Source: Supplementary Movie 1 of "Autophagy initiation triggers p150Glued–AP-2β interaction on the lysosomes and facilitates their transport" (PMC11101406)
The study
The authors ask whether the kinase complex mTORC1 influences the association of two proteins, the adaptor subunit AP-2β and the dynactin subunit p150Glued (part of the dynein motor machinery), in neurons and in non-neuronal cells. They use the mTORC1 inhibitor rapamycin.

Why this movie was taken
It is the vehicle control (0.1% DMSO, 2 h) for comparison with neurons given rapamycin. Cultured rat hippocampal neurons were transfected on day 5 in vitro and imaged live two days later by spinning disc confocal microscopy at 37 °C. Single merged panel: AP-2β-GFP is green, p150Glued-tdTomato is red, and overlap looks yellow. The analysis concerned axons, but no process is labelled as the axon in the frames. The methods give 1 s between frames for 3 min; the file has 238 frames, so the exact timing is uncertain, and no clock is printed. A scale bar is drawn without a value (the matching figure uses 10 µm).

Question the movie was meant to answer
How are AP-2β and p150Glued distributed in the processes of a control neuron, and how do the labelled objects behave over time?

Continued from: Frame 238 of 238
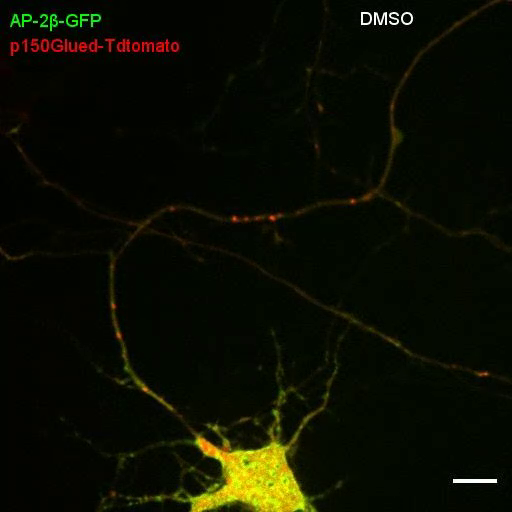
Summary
In this control neuron, the probable axon carries p150Glued clusters that rest for long periods and advance mostly toward the soma. This fits dynein–dynactin pulling cargo retrogradely in interrupted runs, though no motor was tested. Distances assume a 10 µm bar, and times assume 1 s per frame.

Small clusters travel farthest. One on the swelling-bearing distal branch covers about 30 µm toward the branch point over the movie, and one on the axon moves about 21 µm past the crossing and round the proximal bend. Runs reach 0.7–1 µm/s (frames 2–8 and 148–156). Bright clusters are slower. The branch-point cluster moves about 1 µm early, then mainly in frames 91–134 (90–133 s), ending roughly 5 µm nearer the soma. In the proximal pair, one cluster stays while the other pulls away, widening the gap from about 2 µm (frame 42, 41 s) to nearly 7 µm. The distal midway cluster barely moves; its soma-side partner drifts slowly, about 2 µm in all. On the crossing process, one cluster moves about 8 µm, mostly before frame 91 (90 s), while a smaller one splits from it and backs away about 6 µm. One faint cluster runs about 5 µm outward on the other distal branch (frames 134–139).

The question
The movie answers this partly. Distribution is fairly clear: both proteins fill the soma and processes, AP-2β is mostly diffuse and relatively stronger in the short processes, and p150Glued forms discrete axonal clusters. Behaviour is clear for p150Glued: long pauses, slow creeps and brief faster runs, mostly somaward, with small reversals, splits and mergers. Joint movement is unresolved. AP-2β's signal rises slightly at passing p150Glued clusters, about 40% as much as p150Glued's at the proximal mover, but about two-thirds of that rise also appears in the display channel that carries no label. The small remainder fits weak co-transport or crosstalk. Earlier work found AP-2β bound to p150Glued and AP-2 moving retrogradely with autophagosomes (PMC5385568), but overlap here does not prove binding, and any mTORC1 effect needs the rapamycin movie, separate channels and quantification.

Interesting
1. The nearly immobile distal midway cluster sits at the base of a short side branch, which changes shape and looks shorter by frames 182–238. It receives a small cluster (by frame 59) and releases two on its soma side (from about frames 19 and 194). Dynactin cargo may dock where the cytoskeleton is reorganised for branching. The position and the exchange are clear, but the link is a guess. Imaging many side branches with microtubule and actin markers would test it.

2. Small p150Glued clusters line up between the two midway spots by frame 238, where fewer were distinct in frame 1. They can be traced to the two releases from the distal spot, after which each halts short of the soma-side spot. Local obstacles or a shared organelle could make cargo queue; the cause is a guess. Kymographs with endosome, lysosome and mitochondrial markers, plus dynein inhibition, would help.

3. The axon base stays richer in p150Glued relative to AP-2β than the rest of the soma throughout, by about a quarter to a third. It could be a microtubule-rich anchoring zone or a place where returning dynactin collects. The pattern is clear in this cell, but overexpression may exaggerate it. Staining endogenous p150Glued with ankyrin-G, and photobleaching recovery, would test both.

